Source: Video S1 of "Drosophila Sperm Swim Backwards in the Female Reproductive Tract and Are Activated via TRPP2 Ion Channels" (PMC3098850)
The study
The authors film fluorescent Drosophila melanogaster sperm inside the reproductive tract of mated females, and compare wild-type males with males lacking Amo, to ask what this channel does in sperm movement and storage.

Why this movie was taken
It is the wild-type reference. Males with dual-labelled sperm were mated to unlabelled w1118 females; the lower reproductive tract was dissected into saline and imaging started within five minutes of the end of mating. dj-GFP marks sperm tails (green) and ProtB-DsRed marks sperm heads (magenta); both were detected simultaneously. Other parts show the head signal alone in white. The regions filmed are the uterus and the seminal receptacle (a female sperm storage organ), named by on-screen labels where present. Fast confocal imaging, 15 frames per second according to the methods; a clock in seconds and a 50 µm scale bar are printed in the last frame. The movie opens with a title card, which is not data. Playback speed and whether the clock restarts between parts are not stated.

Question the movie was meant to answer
Where are labelled sperm seen in the female tract, and how do their heads and tails move there?

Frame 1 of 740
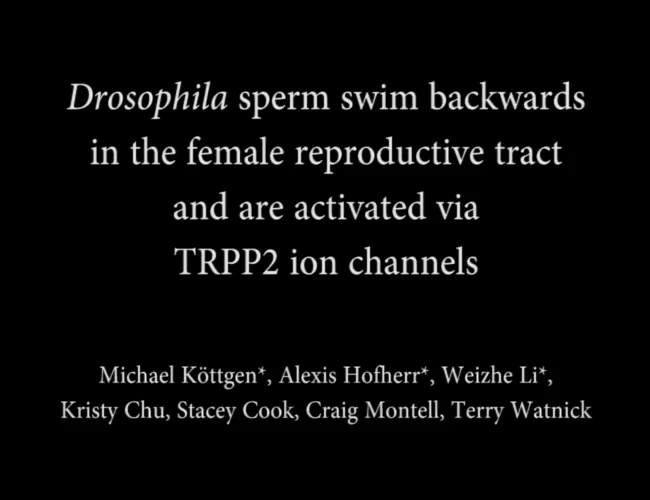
The system is Drosophila sperm within the mated female's lower reproductive tract, but no cell is visible yet: this frame is a title card, so the state of the sperm cannot be read. Its "swim backwards" is the authors' conclusion, still to be tested against the movement of heads and tails.

From other work, each sperm is nearly 2 mm long, almost all of it flagellum, with a needle-like head of about 10 µm. ProtB-DsRed marks the protamine-packed nucleus, and dj-GFP marks the tail, where Don juan protein associates with the mitochondrial derivatives alongside the axoneme. Dynein-driven sliding of axonemal microtubules bends the tail in travelling waves, and the direction of those waves helps set whether head or tail leads. Mating deposits sperm in the uterus, from which some enter the seminal receptacle, a long coiled tube, or the paired spermathecae. Muscle contraction in the female may also carry them, so displacement alone does not prove swimming.

Amo is a Ca2+-permeable TRPP2 channel, and males lacking it make motile sperm that reach storage poorly. This wild-type reference, filmed soon after mating, should show the normal beat and head direction in uterus and receptacle. It cannot by itself show what Amo contributes.

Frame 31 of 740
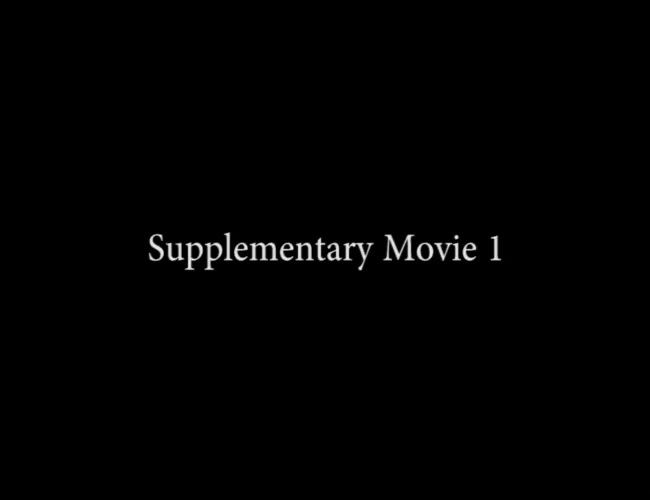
The sperm and the female tract are still out of view: a second title card has replaced the first, so this interval says nothing about where the sperm are or whether their tails beat. The 30 frames that have passed are editing time, not time in the life of the sperm, and should not be counted toward the interval since mating ended.

The backward-swimming claim therefore remains untested. Once cells appear, the useful evidence will be ProtB-DsRed heads moving along their own long axis with the dj-GFP tail ahead of them, and neighbouring heads moving independently or in opposite directions. Neighbours carried together with the surrounding tissue would instead point to muscle contraction or fluid flow in the tract.

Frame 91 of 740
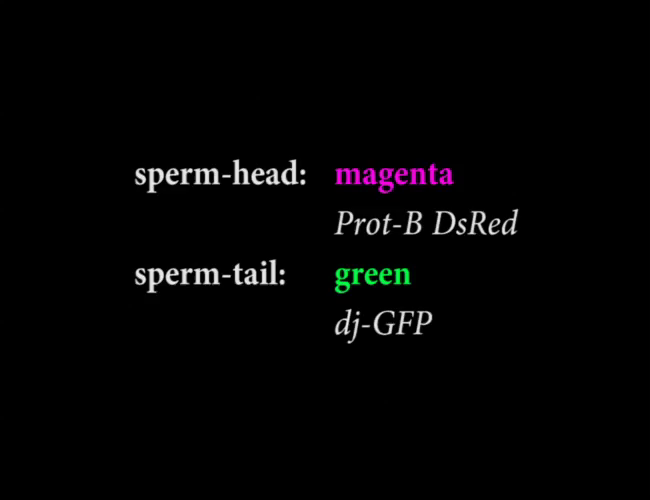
The sperm remain unseen: the cards only identify them as wild-type cells in the female tract and give the key to their labels, so nothing about their position or beat has been shown, and the backward-swimming claim stays untested.

The key does settle what the signals can report. Both proteins are made in the male germline and packed into the sperm before mating, and the female carries neither, so true ProtB-DsRed or dj-GFP must come from transferred sperm. Her tissues can still autofluoresce, however, so a spot should count as a head only if it is needle-shaped, about 10 µm long, and moves or belongs to a tail. Because the two proteins mark opposite ends of the same cell, a head joined to its tail gives that sperm's polarity. Neither protein senses Ca2+, so Amo's activity will not be visible. Over seconds, a head that brightens or fades will probably be moving through the confocal plane, not changing its protein content.

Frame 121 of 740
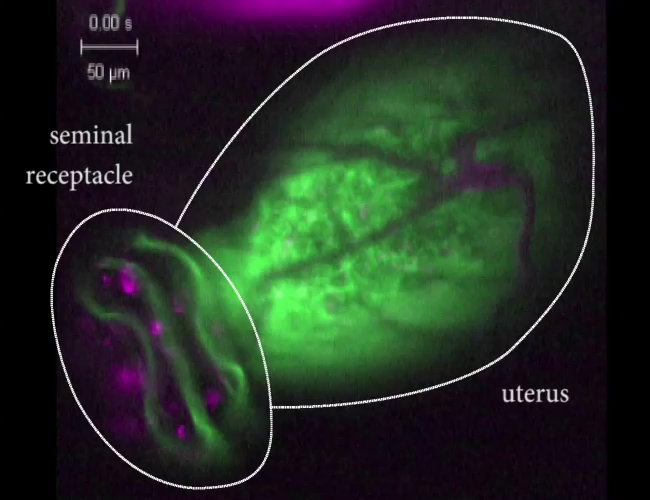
The wild-type sperm already occupy both compartments minutes after mating: a dense mass of dj-GFP tails fills much of the uterus, strongest toward the seminal receptacle, while the receptacle holds slender, curving tail strands. The outlined uterus is only about 350 µm long, so tails of nearly 2 mm must be folded and tangled there. In the receptacle, tails probably line up because the narrow, folded tube confines them.

The strands are the good evidence for sperm in the receptacle; the spots in the ProtB-DsRed channel are not. These spots are mostly rounded, several lie off the strands, and a broad glow in the same channel lies outside the outlined organs. In the same study's amo-mutant movie, a receptacle described as free of sperm shows similar round spots but no tail strands, so most of the spots here are probably female autofluorescence. In the uterus, tail signal largely hides the heads. The dark branching lines across the mass are probably overlying tracheae or tissue folds.

The view is a single held image at 0.00 s, so beat and swimming direction remain unknown.

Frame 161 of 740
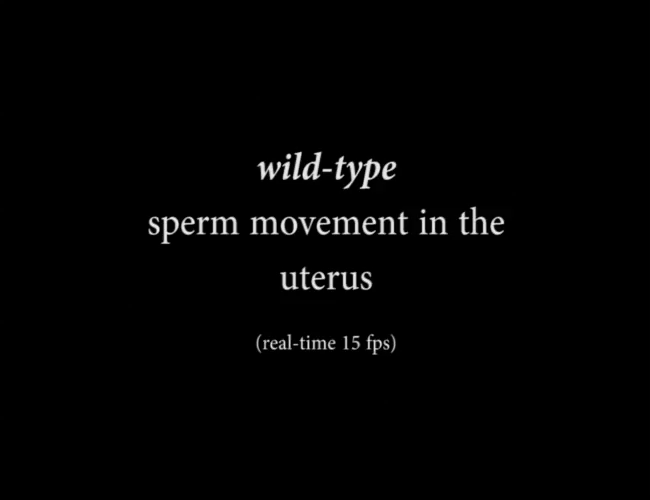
The sperm are out of view again: a card now introduces wild-type movement in the uterus, so the dense tail mass seen there cannot be followed across this gap, and neither beat nor swimming direction has yet been shown.

The card does say that the coming part plays in real time at 15 frames per second, so speeds there can be read directly. That rate also limits what the dj-GFP tails can tell us. A flagellar wave repeating more than about seven times a second would be undersampled and could seem slow or even reversed. Sustained travel of ProtB-DsRed heads over many frames will therefore be safer evidence of swimming direction than the apparent direction of tail waves. In the crowded uterus, tangled neighbours probably also push and drag one another, so a moving head need not be driven only by its own tail.

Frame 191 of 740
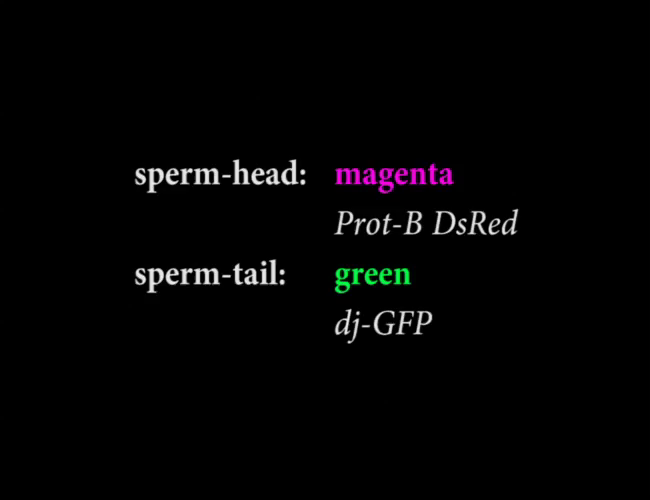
The sperm are still out of view: the label key for the uterus part has replaced its title, so nothing new is shown about their position, beat or direction, and backward swimming remains untested.

The key does tell us that this part will show heads and tails together, which matters for the tangled uterine mass seen earlier. A flagellum evenly marked by dj-GFP could slide lengthwise along its own path and look almost unchanged, while sideways bending would be easy to see. The short ProtB-DsRed head has no motor of its own, so it acts as a tag on one end of the cell and can reveal that hidden sliding. A head moving away from its needle tip, toward the attached tail, would support tail-leading travel, provided the junction between the two can be seen.

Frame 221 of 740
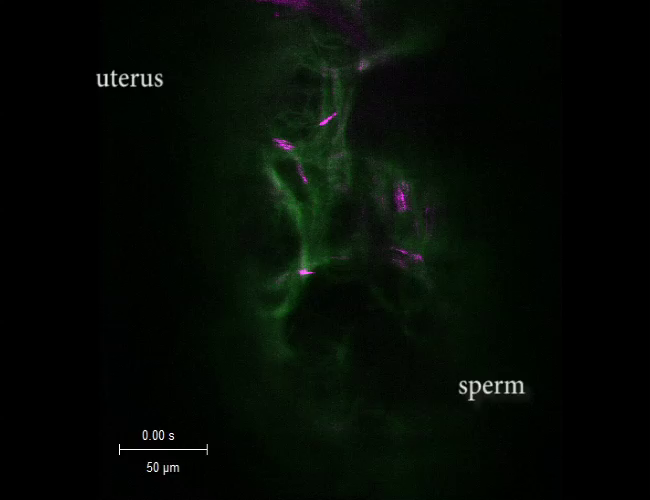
In this view of the uterus, the wild-type sperm lie in a tangle without a common heading: slender ProtB-DsRed heads, each about 10 µm long as expected for single nuclei, point in several directions among curving dj-GFP tails. The tails gather into loose bundles that bend around dark spaces and converge on a narrow strand. Long flagella packed into a short chamber would probably bundle this way, pressed together by neighbours. The dark spaces may hold seminal fluid or simply sperm outside the focal plane.

Some heads are sharp, while others break into close parallel stripes. Those could be several heads side by side, or one head shifting sideways while it was being scanned, so the stripes hint at motion without proving it. No head can be confidently joined to its own tail, and the clock reads 0.00 s, so swimming direction remains open. Heads hidden by tails in the earlier overview can now be followed individually.

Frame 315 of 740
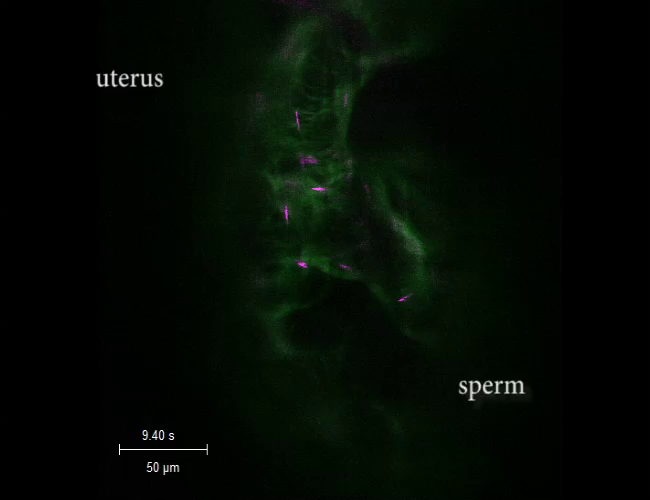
The wild-type sperm are actively reshaping their tangle within the uterus, and individual cells already slide through it on separate courses. In the first 0.8 s, two ProtB-DsRed heads in the upper tangle cross paths, each moving nearly along its own axis: one covers about 45 µm at up to 60 µm/s, the other moves at about 30–40 µm/s on a different heading. The dj-GFP strand where tails first converged loosens, a curved bundle sweeps around the upper dark space by about 1.6 s and later disperses, and a thick oblique bundle gradually consolidates on the other side. Tail beating, transmitted through contact between neighbours, probably drives this; one whole-uterus contraction would carry everything together.

Other heads are held. One stays within about 5 µm at the edge of the lower dark space throughout, tilting from crosswise to oblique, and another beside the small upper dark space stays within a few micrometres for about 4 s while others slide up to it. Entangled tails may be holding them. Block-like striped heads recur, favouring rapid shaking during the scan, though overlapping heads remain possible. No head can be joined securely to its own tail, so backward swimming remains unproven.

The clock advances about 0.1 s per frame, so tail waves repeating faster than about five times a second cannot be followed here. Elsewhere, the fastest wild-type tails in the uterus beat at about 13 per second (PMC10786823).

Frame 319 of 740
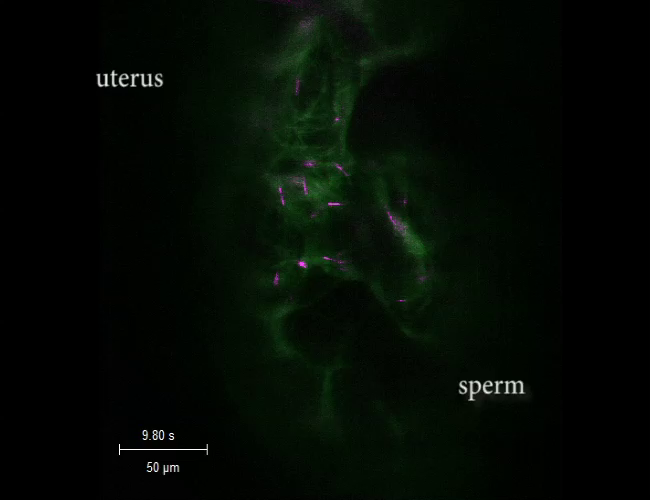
Individual wild-type sperm slide lengthwise through the tangle, the kind of motion that an evenly dj-GFP-labelled tail would hide. Over 0.4 s, one ProtB-DsRed head in the upper tangle travels about 19 µm along its own long axis, in two nearly equal steps (roughly 45–50 µm/s). Another, lower down, covers about 10 µm the same way, also along its axis. A fainter head near the upper dark space seems to move the opposite way while shrinking to a dot, probably tilting out of the focal plane.

The head at the lower edge stays put and that margin barely shifts, so unequal neighbouring speeds argue against one contraction or flow carrying all the sperm. Each flagellum probably drives its cell along channels between packed tails, although dragging by neighbours is possible. A striped head that stays in place fits rapid shaking without progress.

No head–tail junction is resolved, so axial travel is supported but which end leads is not.

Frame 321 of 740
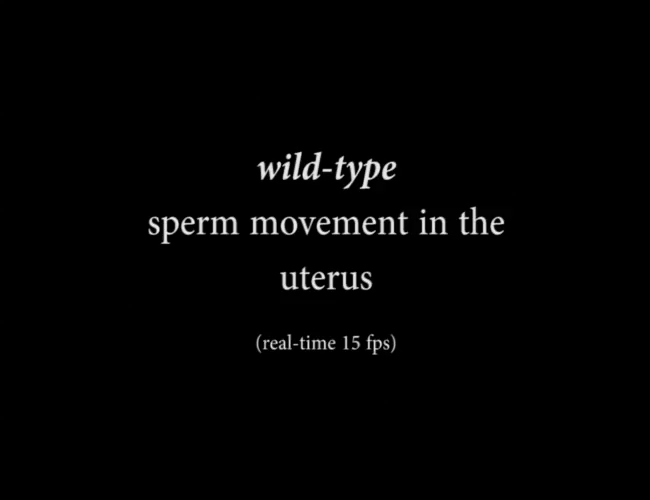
The sperm are out of view again: a card for wild-type movement in the uterus replaces the tangle, so nothing new is shown about tail beat or which end leads. In the last view, at 9.80 s, ProtB-DsRed heads still lay at many angles among the dj-GFP tails. Sperm had therefore moved for nearly ten seconds without settling into a shared heading, which fits many separately driven flagella better than one flow sweeping the mass along.

The repeated card suggests a second showing of uterine sperm, perhaps with heads alone. That would make lengthwise sliding easier to follow, but without tails a head's path cannot show whether it leads or trails unless its needle tip can be recognised.

The card's 15 frames per second does not conflict with the printed clock. It is probably the rate at which the microscope recorded, of which this movie shows about ten views per second, so the clock-based sliding speed of about 45–50 µm/s stands.

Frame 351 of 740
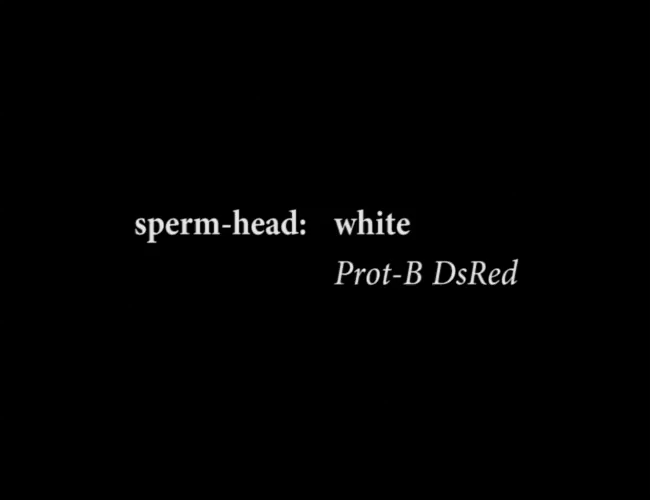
The sperm are still out of view, so their movement and leading end remain as unresolved as before; the card confirms that the next uterine part shows ProtB-DsRed heads alone, as I had guessed.

Without the tails, this part can show how individual cells move but not what pushes them. The protamine-packed nucleus is probably stiff, so a head that shortens without losing its straight outline has more likely tilted out of the focal plane than bent. A head that backs up along the path it has just taken would suggest that its flagellum reversed its drive, or that entangled neighbours pulled it back. Heads hidden under dense dj-GFP signal should also become countable. If the heads start in the same arrangement as in the two-label part, this is the same sequence shown again and should not be counted as independent evidence of sliding.

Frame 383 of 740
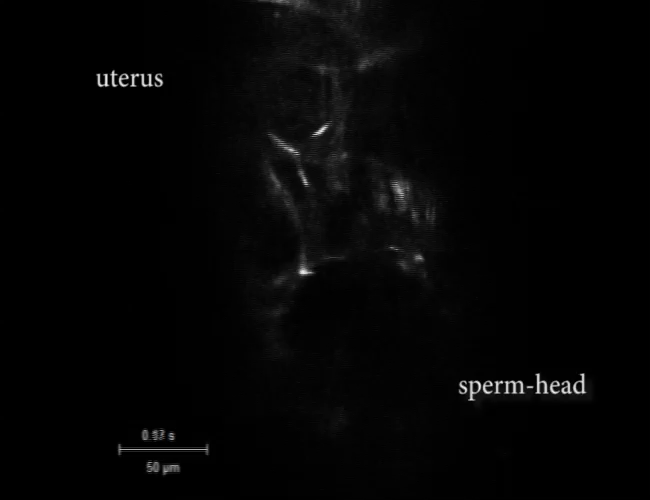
Without the tail signal, the uterine sperm still show no shared heading: three sharp ProtB-DsRed heads in the upper tangle point along different axes, and another bright head sits at the edge of the large dark space. Their positions match the opening moments of the two-label part, so this is the same recording shown again, adding clarity but no independent evidence.

One oblique head signal is about 20 µm long, roughly twice a single nucleus. The view blends two moments on alternating lines, as the overlaid clock digits show, and in the two-label part one head slid about 8 µm along this same axis between those moments. The streak is therefore one sliding sperm seen twice, not two heads end to end. Fine stripes across heads here come from the same blending and should not be read as shaking.

The dim curved strands are too long for nuclei and follow the dj-GFP bundles, so they are probably tail-signal bleed-through. Few heads lie in focus, so those hidden by tails still cannot be counted, and which end leads remains unknown.

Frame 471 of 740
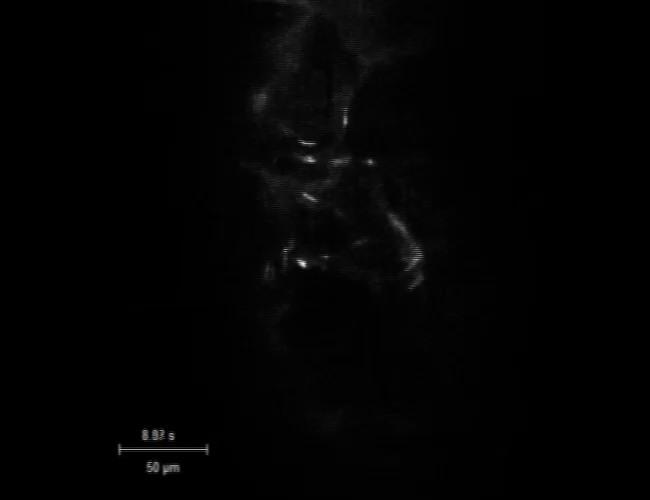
The uterine sperm keep exchanging places while a few stay moored. Through to about 8.9 s, ProtB-DsRed heads appear, slide, change angle and vanish throughout the tangle, yet the head at the dark-space margin moves only about 5 µm and tilts from crosswise to oblique, as if pivoting where its tail is caught. A second head, beside the small upper dark space, barely shifts for the first 4 s while other heads slide up to it. Several heads later lie crosswise higher up, but with no visible tips this is not evidence of a shared heading.

A head shows up deep in the large dark space from about 1.2 to 1.7 s, turning as it does, and one is there again at about 2.4 s. Sperm can therefore probably enter that region, although one could have been passing above or below it.

The dim strands loop around the upper dark space near 1.4 s, then disperse, while another consolidates obliquely near the opposite margin. This repeats the dj-GFP bundles' sequence, so the strands are probably tail bleed-through, and the head positions follow the two-label part moment by moment. Which end leads remains unresolved.

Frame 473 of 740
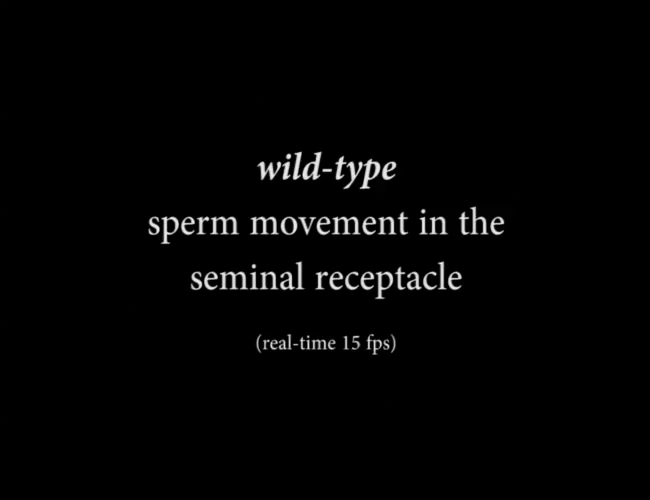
The sperm are out of view again, as a card moves from the uterus to wild-type movement in the seminal receptacle. The uterine part therefore ends with independent motion and lengthwise sliding supported, but with the leading end unresolved.

The new compartment should be a better test of direction. The receptacle is a narrow tube, and the overview showed slender dj-GFP strands there rather than a dense tangle, so confined sperm can probably travel only up or down the lumen. A ProtB-DsRed head sliding along that axis would then be easier to relate to its tail. Neighbours passing in opposite directions would argue strongly for flagellar drive, whereas all of them shifting together with the wall would suggest contraction of the muscle around the tube.

The card again claims 15 frames per second, so receptacle speeds should be checked against the printed clock before comparing them with the uterus.

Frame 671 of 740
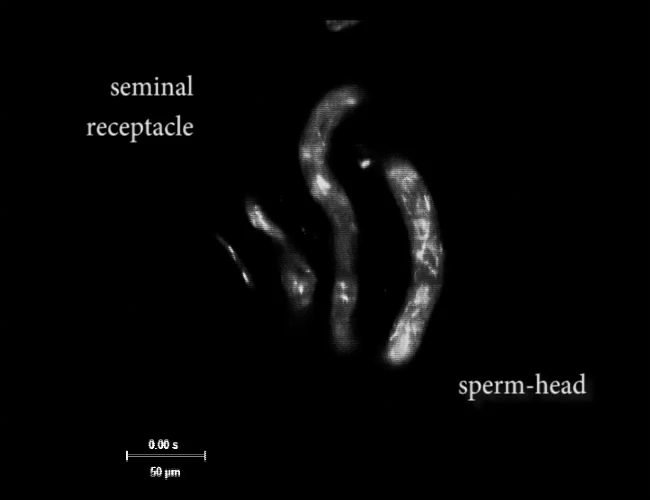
Wild-type sperm fill several loops of the seminal receptacle and travel both ways along them while the tube hardly moves, which favours flagellar drive over muscle contraction. For 7.8 s, dj-GFP tails pack the loops, and their pattern reshuffles within about a second although the loop edges shift by less than 1 µm on average. Near 4.6–4.8 s, the margin of one upper bend turns uneven and then recovers, perhaps from tails pressing on the wall or a slight contraction.

A strand of tails about 4 µm wide, probably a loop grazed by the focal plane, shows the traffic best. One ProtB-DsRed head slides about 30 µm along it in 2 s (roughly 16 µm/s), a head then goes the opposite way at about 20–35 µm/s, and another head signal returns at about 26 µm/s, all slower than the fastest uterine sliders. In the middle loop, heads seem to leave one cluster in opposite directions within the same second, which a single flow could not do, while a lower cluster holds for about 2.8 s.

The outer loop, about 21 µm across, is crowded with heads at many angles; the middle one, 16–19 µm across, has fewer, mostly lengthwise. In other work, the distal half of the receptacle has the wider lumen and holds most stored sperm (PMC10847118), so the outer loop may be distal. A spot fixed between loops is probably autofluorescence. The heads-only view that follows opens on the same arrangement. No head–tail junction is resolved, so the leading end stays unknown.

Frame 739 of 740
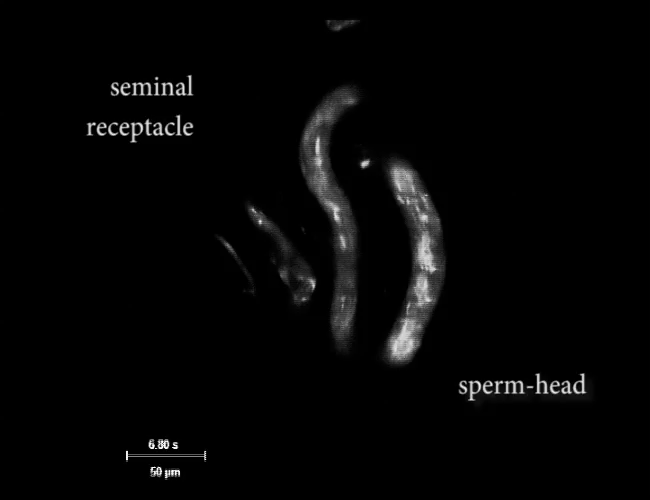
The sperm keep moving within a receptacle that barely moves itself: over 6.8 s, the loops hold nearly the same outlines while ProtB-DsRed heads rearrange inside them. Head positions match the two-label part moment by moment, so this is the same recording with heads alone, not a second example. Flagellar beating probably drives the movement, since a strong contraction should shift or pinch the wall and one flow should carry neighbours the same way.

In the middle loop, the upper cluster breaks up within a second while the lower one lasts for nearly 3 s, and stretches that looked empty later hold heads. By 4.6–6.8 s, many slender heads lie along the lumen, consistent with the narrow tube guiding travel lengthwise. In the thin strand, the first head leaves by about 2 s, another crosses the other way, a head signal returns from the far end between about 3.4 and 4.4 s, and the strand then stays nearly empty until about 6.2 s. That gap is a pause in traffic, not bleaching, because heads appear again afterwards. The outer loop stays crowded, with short oblique and crosswise signals that could be turning heads, overlaps or two moments blended together.

The diffuse glow follows the loops and is probably mostly dj-GFP bleed-through, so brightness is not a head count. Without tails, backward swimming remains the authors' conclusion, not something these views prove.

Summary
Wild-type sperm are moved mainly by their own flagella: dynein-driven bending (known from other work) probably propels each cell through crowded neighbours. The overview, a still at 0.00 s, shows dj-GFP tails densely packed in the uterus and slender strands already in the seminal receptacle, soon after mating.

In the uterus (0.00–9.80 s), tail bundles converge, sweep and disperse within seconds. ProtB-DsRed heads point many ways and slide independently at about 30–60 µm/s; two cross paths in the first 0.8 s, and another slides about 18 µm in the last 0.4 s. A few heads stay moored. The heads-only part replays this recording, so it adds clarity rather than independent evidence.

In the receptacle (0.00–7.80 s), tails pack the loops and reshuffle within about a second while the tube edges shift by less than 1 µm on average. Along one thin strand, heads travel both ways at roughly 15–35 µm/s. This favours flagellar drive over muscle contraction or one steady flow, although gentle flow could still contribute. The heads-only receptacle part is again a replay.

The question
The movie answers this partly. Location is clear: labelled sperm occupy the uterus (frames 121, 221–319) and the seminal receptacle (121, 531–609, replayed in 671–739). In the overview's receptacle, tail strands are the evidence; the rounded head-channel spots are probably autofluorescence, because similar spots appear in the same study's amo-mutant receptacle, described as having no sperm. Movement is also clear: uterine tails bundle and reorganise, and heads slide lengthwise, change angle or stay moored (221–319, replayed in 383–471). Receptacle tails shift in place, and heads move in both directions along a nearly still tube (531–609), though single heads can be followed only where they are sparse.

Swimming direction is not answered here. No head is securely joined to its own tail, so "backwards" rests on the title card (frame 1). A companion movie from the same study does show a lone wild-type sperm moving tail first in the receptacle, but this one cannot show that the crowded cells do the same. Individual beats are not resolved, and without mutant sperm nothing here tests Amo.

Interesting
1. One uterine head stays within about 5 µm for nearly 10 s, and another for about 4 s, while neighbours slide at up to 60 µm/s (221–319). Their tails may be snagged, or the heads may adhere to the lining. I am fairly sure they are retained; the cause is a guess. Sparse labelling with faster 3D imaging could separate these.

2. Uterine heads move without a shared heading for nearly 10 s (221–319). Storage may therefore depend on sperm finding the receptacle entrance, perhaps aided by the female, rather than on mass alignment. Lack of alignment here is fairly certain; the consequence is speculative. Tracking heads near the entrance, with female muscle silenced, would test it.

3. Receptacle traffic runs both ways and sperm seem slower there than the fastest in the uterus (531–609), so minutes after mating, sperm may still be shuffling rather than settled. I am confident of the two directions in the thin strand, less so of the speed difference, which rests on few heads. The outer loop holds many more heads than the middle one although it is only slightly wider (about 21 against 16–19 µm), so position along the receptacle may matter more than room to turn. Whole-receptacle 3D stacks over hours would test both.

